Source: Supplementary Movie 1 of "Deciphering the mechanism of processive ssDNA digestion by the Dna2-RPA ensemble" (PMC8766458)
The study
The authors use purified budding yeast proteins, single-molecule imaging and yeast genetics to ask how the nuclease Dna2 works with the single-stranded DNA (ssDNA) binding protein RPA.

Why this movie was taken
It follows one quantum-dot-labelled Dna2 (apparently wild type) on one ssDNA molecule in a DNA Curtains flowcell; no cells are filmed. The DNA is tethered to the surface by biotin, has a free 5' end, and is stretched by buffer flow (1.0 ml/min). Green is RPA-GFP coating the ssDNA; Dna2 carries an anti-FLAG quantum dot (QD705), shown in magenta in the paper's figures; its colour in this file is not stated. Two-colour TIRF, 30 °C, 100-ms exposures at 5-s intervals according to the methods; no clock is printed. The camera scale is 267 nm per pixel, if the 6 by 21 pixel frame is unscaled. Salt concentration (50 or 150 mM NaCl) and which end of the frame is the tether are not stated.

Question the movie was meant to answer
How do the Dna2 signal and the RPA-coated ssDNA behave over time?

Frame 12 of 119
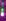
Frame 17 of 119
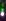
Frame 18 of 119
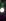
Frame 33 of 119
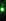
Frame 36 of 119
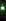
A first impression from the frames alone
The Dna2-marked end jumps about 1 µm inward while nearly all RPA stays on the strand. Seen: between frames 17 and 18 the joint spot moves to about where the inner RPA spot was. The outer stretch goes dark and stays dark, yet summed RPA-GFP does not fall at the jump and settles only about 15% lower (clipped, so approximate). Established: a flow-stretched strand shortens if it is degraded, compacted or slackened; degradation should release RPA along with the cut DNA. Inference: this is collapse of RPA-ssDNA into a focus, not digestion of a micrometre of strand. Dna2 might bridge or loop distant RPA-ssDNA, or push RPA ahead in a fast burst. The jump follows soon after the free quantum-dot haze clears, so a buffer change at the end of the injection (salt, ATP, free RPA) is another possible trigger. The background does not predict shortening with RPA retained.

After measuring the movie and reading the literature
DNA end jumps inward but keeps much RPA
In the one molecule filmed, shown as Dna2 digesting a DNA strand, the Dna2-marked end jumps about 0.9 µm inward within 5 seconds while an estimated 53-87% of the protein coat stays as a bright spot, so part of the shortening may be bunching up rather than digestion; the cause is untested.

The deciding tests cannot be run on this file: it holds one molecule, 6 by 21 clipped and compressed pixels, with no control movie. One measurement also went against the finding.

A single RPA-coated strand, stretched by flow, carries Dna2 at its free 5' end. That end does not move for 17 frames, then jumps 0.93 µm towards the tether in one 5-s interval and settles 1.20 µm in. The paper plots the jump in Fig. 1c-d and calls the shortening 'presumably' digestion.

If the outer stretch were simply destroyed, its RPA should go too, leaving about 42-48% of the RPA-GFP. How much stays depends on background. Outer-row background gives 83%. Fits with a local background give only 53-57%, close to the digestion prediction, and 60-63% when clipped pixels are discounted. The lane once the strand has gone is a better reference: it is nearly dark, so the glow those fits subtract mostly belongs to the molecule. With it, 77-80% stays and the inner region gains half of what the outer loses. Every estimate exceeds the prediction, but the harshest only slightly. A real loss at frame 117 removes 85% by the same measure. The first reader's 'nearly all retained' is true only at frame 18.

Speed is a second difficulty for digestion: about 690 nt/s or more at the authors' conversion, in experiments that list no ATP.

I favour retraction of RPA-ssDNA into a focus, possibly with cutting (about 42%). This is inferred; its trigger and Dna2's part are untested. Digestion is close behind (about 30%), because the remaining strand may look brighter near the surface or retract once its end is lost, and because shortening of about 0.4 µm or more depends on the nuclease across molecules (28/69 against 6/43, p = 0.003). At 0.9 µm and above the difference is unresolved (11/69 against 2/43, p = 0.13). A buffer or free-RPA change after the plug is possible, though the inner band stays in place.

The paper's methods track only Dna2; I found no RPA-GFP measurement in its text, the single-molecule figures, the Fig. 8 model or the review file. RADX is the nearest case I opened: it compacts RPA-ssDNA without significant GFP loss. What would be new is the same behaviour under Dna2, resting on one jump in one molecule.

Raw GFP counts for all displaced molecules, neighbours aligned to the plug, the nuclease-dead set and a flow stop-restart would decide it.

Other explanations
1) Digestion, as the paper says, about 30%. Two ways to keep GFP high: the remaining focus looks brighter in TIRF (about 1.7-fold needed), or losing the end lowers flow tension so the rest retracts as well (inference; the vacated share is then not an exact prediction). For: nuclease-dependent shortening (p = 0.003), partial GFP loss, harsh-background result of 0.53-0.57, free end already bright before Dna2. Against: at least 690 nt/s apparently without ATP; half the outer loss reappears inside.
2) Flow, buffer or free-RPA change at the end of the plug, about 12%. For: the jump comes 9 frames after the haze starts to clear; RPA in the sample (2 nM) falls to 0.1 nM; RPA amount and binding mode alter ssDNA length. Against: the dim inner band stays (956 before, 1065 after); single step during a gradual clearing. Neighbouring strands are not in the crop.
3) Release of a pinned or looped strand, about 8%. For: abruptness. Against: end jitter alike before and after (0.21, 0.24 px).
4) One internal cut freeing the outer fragment, about 4%. Against: it should remove RPA and Dna2 together, as at frame 117.
5) Retention produced by clipping, encoding or background choice, about 4%. For: the estimate spans 0.53-0.87. Against: gamma, crosstalk, QD-free and empty-lane tests. The step itself is in the published kymograph.

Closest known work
Nearest opened: PMC7430644 RADX (passages). Same: RPA-GFP-coated ssDNA curtains shorten without significant GFP loss. Differs: human RADX, compaction to the barrier, no nuclease. What would be new: Dna2 in place of RADX, in a movie read as digestion; only 1 molecule supports it.
PMC8766458 (source, opened): same molecule and jump, read as digestion; RPA retention not quantified.
PMC10313831 (passages opened): yeast RPA-ssDNA curtains; length depends on RPA amount, binding mode and secondary structure. No Dna2.
PMC7430649 Bad (passages opened): bacterial DNA2-like enzyme loops ssDNA, ATP-dependent and seen when nuclease is suppressed.
PMC9169624 HELB (passages opened): RPA-interacting looping motor, ATP-dependent, clears RPA.
PMC8586334 (passages opened): yeast nuclease-dead Dna2, 44 bp/s with RPA and ATP; no compaction found in the passages read.
PMC4652220 and PMC13255724: abstract openings only, not opened.

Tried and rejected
Local-background fits went against retention (0.53-0.57); the empty-lane test shows they subtract glow that mostly belongs to the molecule, but I keep them as the lower bound. Clip-aware fits remain low (0.60-0.63). QD bleed-through: GFP does not follow QD fluctuations, QD-free frames agree. Gamma: 0.77-0.87. Per-pixel colour: unusable, chroma is smoothed. Second step: does not add firm evidence. Nuclease independence of the micrometre class: not claimed, p = 0.13 is inconclusive and the wider class is nuclease-dependent, p = 0.003. Comparison with 44 bp/s unwinding dropped as evidence: duplex unwinding is not ssDNA cutting. Six limited searches found no Dna2 compaction of RPA-ssDNA.

